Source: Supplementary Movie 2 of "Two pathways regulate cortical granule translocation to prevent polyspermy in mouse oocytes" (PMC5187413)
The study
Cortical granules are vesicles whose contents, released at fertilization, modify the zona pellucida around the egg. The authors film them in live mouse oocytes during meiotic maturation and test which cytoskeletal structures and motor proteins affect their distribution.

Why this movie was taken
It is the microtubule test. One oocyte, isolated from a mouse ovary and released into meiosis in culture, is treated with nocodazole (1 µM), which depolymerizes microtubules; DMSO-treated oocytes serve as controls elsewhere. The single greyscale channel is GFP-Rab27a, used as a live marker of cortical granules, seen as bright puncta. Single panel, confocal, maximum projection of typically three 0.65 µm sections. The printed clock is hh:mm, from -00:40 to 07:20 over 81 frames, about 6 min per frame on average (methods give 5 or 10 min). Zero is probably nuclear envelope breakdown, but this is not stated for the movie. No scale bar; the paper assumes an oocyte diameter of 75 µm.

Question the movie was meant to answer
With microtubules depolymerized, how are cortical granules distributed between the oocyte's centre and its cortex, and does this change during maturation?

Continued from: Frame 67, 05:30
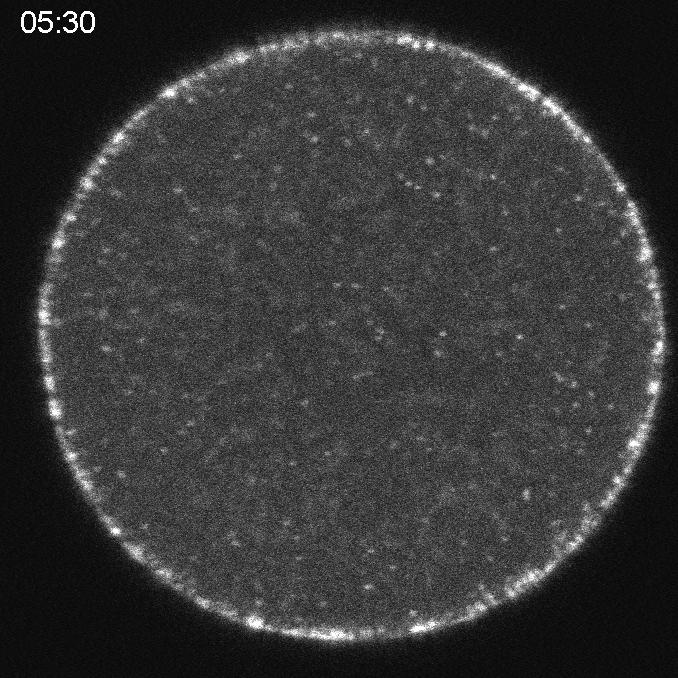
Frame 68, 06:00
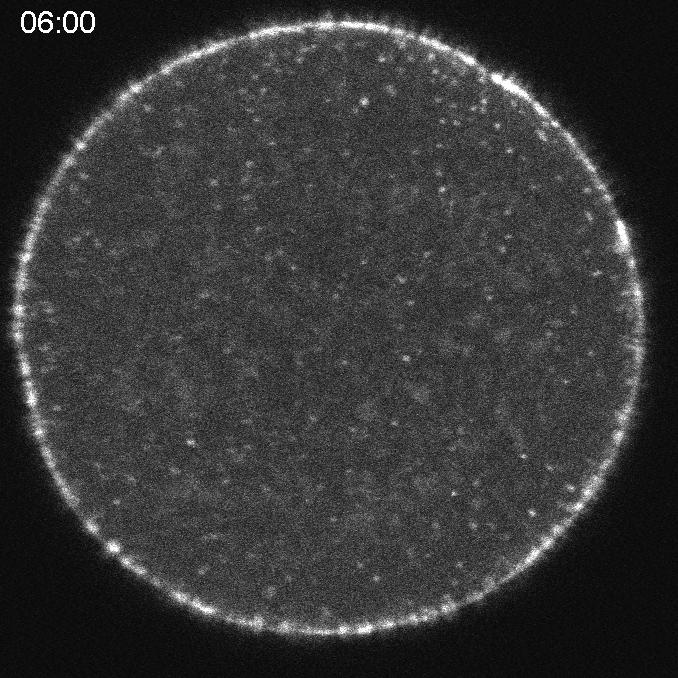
The oocyte's cytoplasm has refilled: after the 30-minute gap the section holds about a quarter more interior granules than at 05:30, with the largest gain, over 40%, 3–8 µm beneath the membrane. Losing microtubules has therefore neither stopped granules from moving nor led to complete clearance. Single granules remain within about 5 µm of the centre. A dozen or more now crowd 2–8 µm beneath one broad stretch of cortex. Actin-based transport or flow may have brought them there, but the cell has also moved by about 3 µm, so a new section could contribute, and neither route nor direction can be read.

The rim has gained as well. Along about 33 µm of cortex, over the same crowd, it is somewhat brighter than at 05:30, while the rest is no brighter, so the refilling does not look like docked granules being released. The docked layer has also become smoother along much of the cortex, and its pattern of bright spots no longer matches 05:30, which half an hour of regrouping could explain. Fine projections fringe the rim; these are possibly microvilli carrying membrane-bound Rab27a. The rim has no large gap, so this section shows neither widespread exocytosis nor a granule-free domain.

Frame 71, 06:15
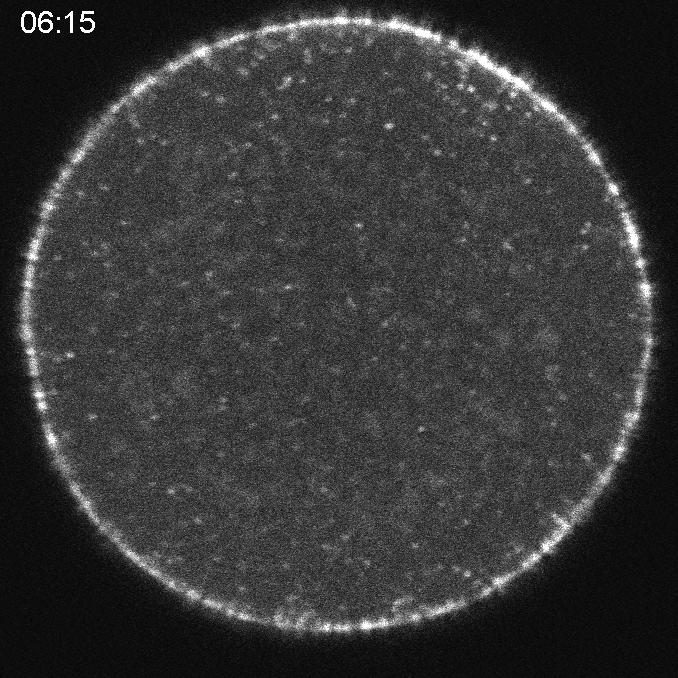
The oocyte keeps its refilled cytoplasm, and granules gather at one side of the cell both beneath the cortex and in it. The crowd seen at 06:00 occupies the same region through 06:15, but its members change position at each time point: a bright pair lies about 6 µm beneath that cortex at 06:10 and is not recognisable five minutes later. Directly over the crowd, about 33 µm of rim has brightened by roughly 15% since 05:30, while the rest of the rim has not. Supply from the crowd followed by docking would fit, with subcortical actin or converging flow holding the crowd without binding any one granule; a local slant of the section could add to the brightness.

At 06:15 small clumps also sit 1–3 µm inside the rim at two places on the opposite side, where none was distinct at 06:10. These could be granules awaiting capture, granules leaving, or a change of section. Several granules remain within about 6 µm of the centre throughout, so the deep cytoplasm is not emptying.

The docked layer remains nearly continuous; a compact bright patch spreads into a longer arc from 06:05, suggesting sideways regrouping without loss of retention.

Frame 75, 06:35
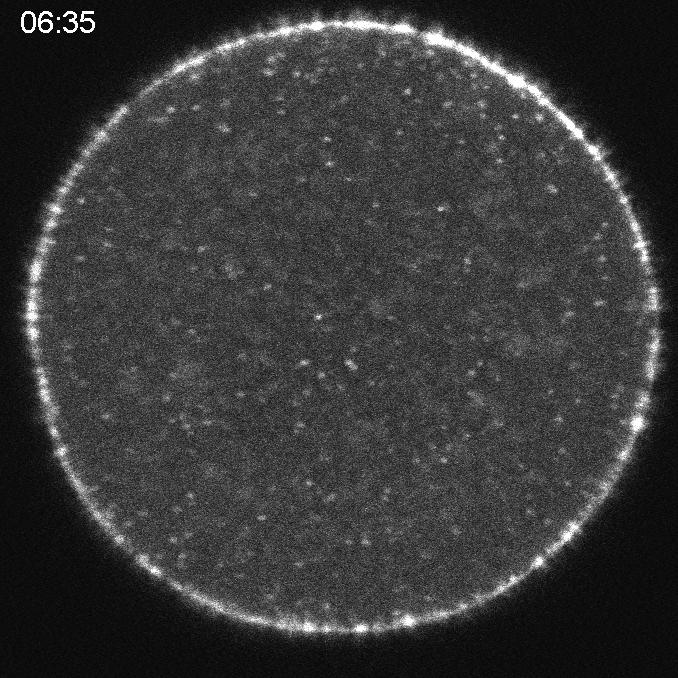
The oocyte keeps concentrating docked granules on one side. The stretch of rim over the subcortical crowd brightens further, to nearly 30% above its 05:30 level by 06:30–06:35, and merges into a thick, almost unbroken band, while the rest of the rim hardly changes. The crowd beneath lasts throughout but loosens, with members lying deeper by 06:25 and spread along the neighbouring cortex by 06:35. Local delivery and capture from this crowd is the simplest reading, although no single granule is followed into the rim and a slanted section could contribute.

Transport or stirring that does not need microtubules persists late in maturation: the centre nearly empties at 06:30, yet six granules lie within about 6 µm of it at 06:35. The small clumps on the opposite side have gone without an obvious gain in the rim there, so their capture is unproven.

Within the bright stretch, granules regroup. On one flank a thick patch just inside the rim at 06:25 gives way to a compact bright spot in the rim at 06:30, less prominent by 06:35. Nearby, a stretch of about 6 µm thins without opening a gap, so this is probably not a granule-free domain.

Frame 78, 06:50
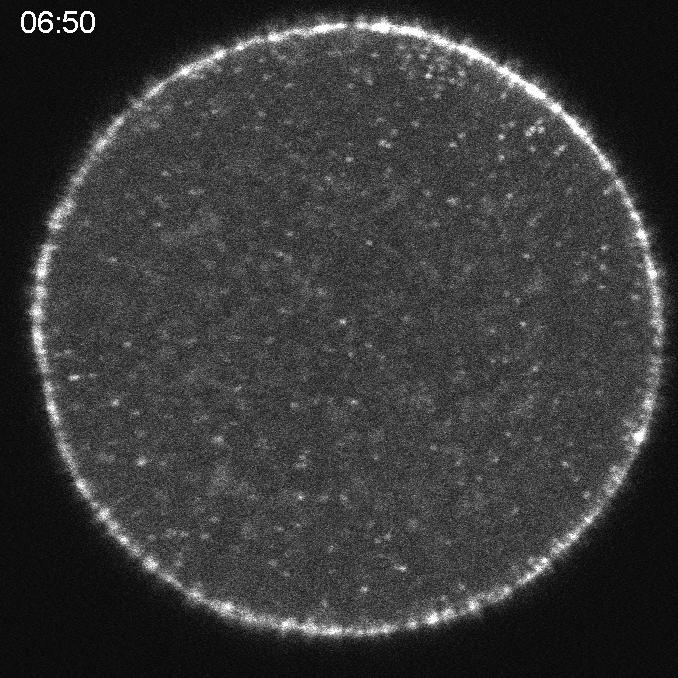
The oocyte holds its lopsided distribution: the stretch of rim over the subcortical crowd stays nearly 30% brighter than at 05:30, and granules keep gathering beneath it. The crowd is looser and less distinct at 06:40 and 06:45. By 06:50 two compact groups, one of fifteen or so granules and one of about eight, lie roughly 2–7 µm beneath the same broad stretch of cortex, some 14 µm apart. Such quick regrouping favours subcortical actin that repeatedly gathers and releases granules, or converging flow, over firm binding; a small change of section could also bring groups into view. The rim gain shows that docking and gathering coincide here, but not which granules docked.

Single granules still lie within a few micrometres of the centre at each time point, and the cytoplasm as a whole is at its fullest since about 01:45, so the interior is refilling rather than emptying.

The docked layer also keeps regrouping. One bright rim patch lasts through 06:45, then breaks into beads, while a compact spot on the same flank spreads into an arc and is distinct again at 06:50. Only breaks of about 1 µm or less interrupt the rim, too small to suggest a granule-free domain.

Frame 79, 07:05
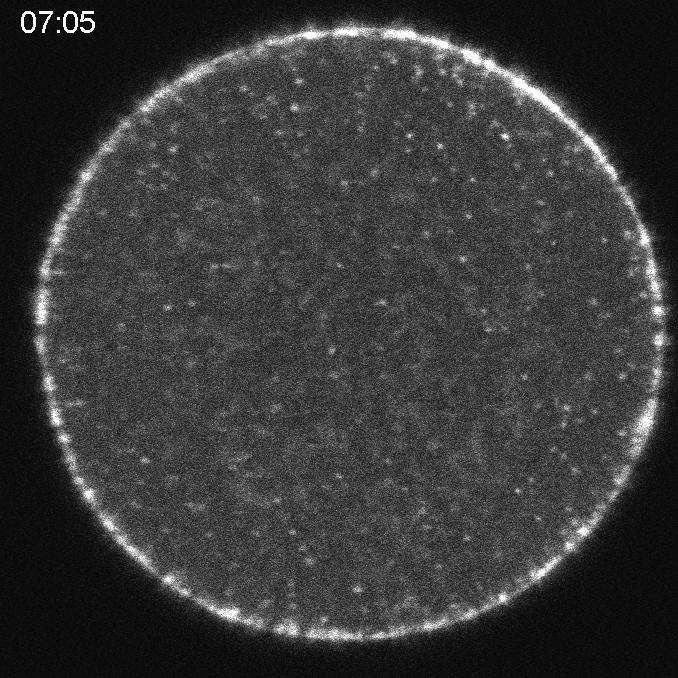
The oocyte keeps its bright cortical stretch while the two subcortical groups seen at 06:50 come apart within 15 minutes. Their granules, or replacements, now lie loosely from just inside the rim to about 10 µm deep beneath the same broad stretch of cortex. The rim there is smooth and remains nearly 30% brighter than at 05:30, but no brighter than at 06:50, so this dispersal did not add detectably to the docked layer. Another loose group of eight or so has appeared 5–8 µm beneath a different stretch. Short-lived gathering by actin or flow still fits.

On one flank a short streak joins the rim, possibly a granule arriving or leaving. Similar streaks deeper in the cell share its orientation, so scanning may stretch moving granules, and it is weak evidence for radial transport.

The centre still holds a few granules and the cytoplasm stays fuller than in the sparse hours around 03:00–04:00. The docked layer regroups, a compact spot spreading into an arc, with no large gap, so cortical retention persists without microtubules.

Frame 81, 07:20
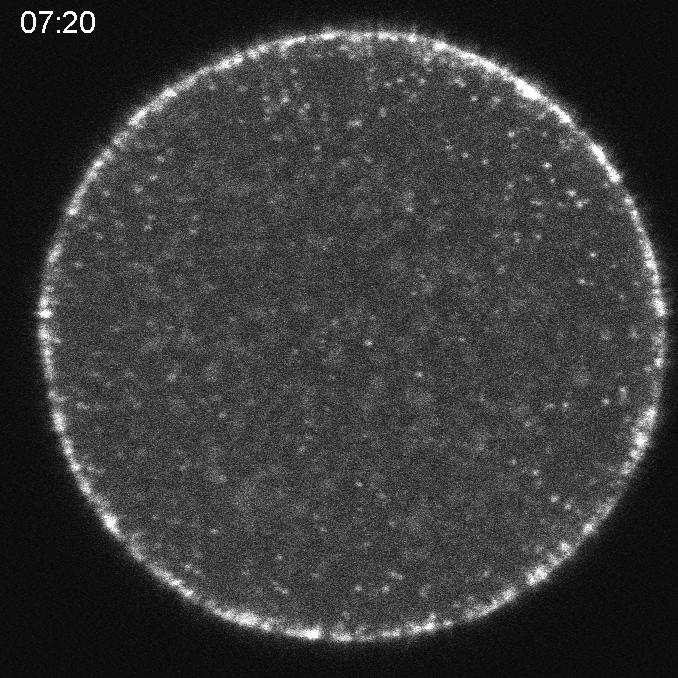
The oocyte ends the movie with a strongly covered cortex and a refilled, moving interior pool. The loose granules beneath one broad stretch of cortex spread along it by 07:10, and by 07:20 many lie 6–14 µm deep. The bright stretch of rim above them dims slightly at 07:10 and 07:20, by about 6%, so this gathering has probably moved inward, and perhaps lost a few docked granules, rather than fed the rim further. One or two granules still lie within about 3 µm of the centre.

In the rim, a long bright arc has condensed into a compact patch, while on another flank a stretch of about 3–4 µm thins as granules appear 1–4 µm inside it. This could be undocking, although regrouping or a change of section is equally possible.

Compared with the start, the rim is well over half again as bright, whereas the cytoplasm holds about as many granules as it did then: the clearance that emptied it around 03:00 has largely reversed in the outer layers. Clearance, movement and docking therefore probably do not need microtubules, with actin the likely alternative, and later refilling came without a loss of docking overall.

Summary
The mouse oocyte must dock its cortical granules beneath the plasma membrane before fertilization, and here it does so with microtubules presumably depolymerized. At -00:40, GFP-Rab27a marks a cortical rim and many interior granules around an intact germinal vesicle. By 00:00 unbound marker fills the former nucleus and granules enter it from 00:05, so clock zero is nuclear envelope breakdown.

Clearance is gradual and starts near the cortex. The layer 3–8 µm beneath the membrane thins from about 00:50, the deeper cytoplasm follows from about 01:50, and by 02:45 interior numbers are about half those at 00:15–00:40. The rim brightens steadily while the unbound signal stays nearly constant, as expected for granules moving into it. A sparse, moving pool then persists until about 04:25.

The interior refills slowly after that and clearly by 06:00, returning to about its starting number by 07:20. From 06:00 granules crowd beneath one broad stretch of cortex, and about 33 µm of rim over them becomes nearly 30% brighter, so gathering and docking coincide on one side. The rim does not lose signal overall as the interior refills.

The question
Largely answered for one cell. With nocodazole, granules move from the interior to a nearly continuous rim during the first three hours. The control oocyte of the same study follows nearly the same course by the same measures: its subcortical layer falls to about a third by 02:25, and the ratio of rim to cytoplasm rises from about 1.0 to 1.4. The nocodazole oocyte goes from about 1.0 to 1.4 by 02:50. By contrast, the oocyte given cytochalasin D keeps a crowded interior and a weak rim throughout, and the oocyte lacking formin-2 gains a rim but keeps its deep granules. Actin rather than microtubules therefore carries granules outward, in agreement with other work (PMC6531442). The limits are one cell per condition, thin sections and no direct proof of microtubule loss. The missing spindle area, visible in the control by about 05:15, supports that loss. The control's granule-free domain opens only near 08:00, so its absence here by 07:20 says little.

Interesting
1. The interior refills late without a net loss of rim. The control also regains subcortical granules from about 05:00, and strongly after 08:30, so nocodazole is probably not the cause. New granules, continued marker loading or partial undocking could explain it. Confidence is high for the refilling and low for the cause. Photoconverting docked granules would show whether they return inward.

2. The late bright stretch of rim above a granule crowd suggests a one-sided cortex without a spindle, but a slanted section could contribute. Confidence is moderate for the pattern and low for polarity. Whole-volume imaging with chromosome and F-actin labels would test it.

3. Faint, blurred patches build up gradually from about 03:00 and also appear in the control, so they are not caused by microtubule loss. They may be other membranes carrying Rab27a. Confidence is moderate. Co-imaging endosome and endoplasmic reticulum markers would identify them. Fine projections at the rim, possibly microvilli, could add some non-granule signal there.

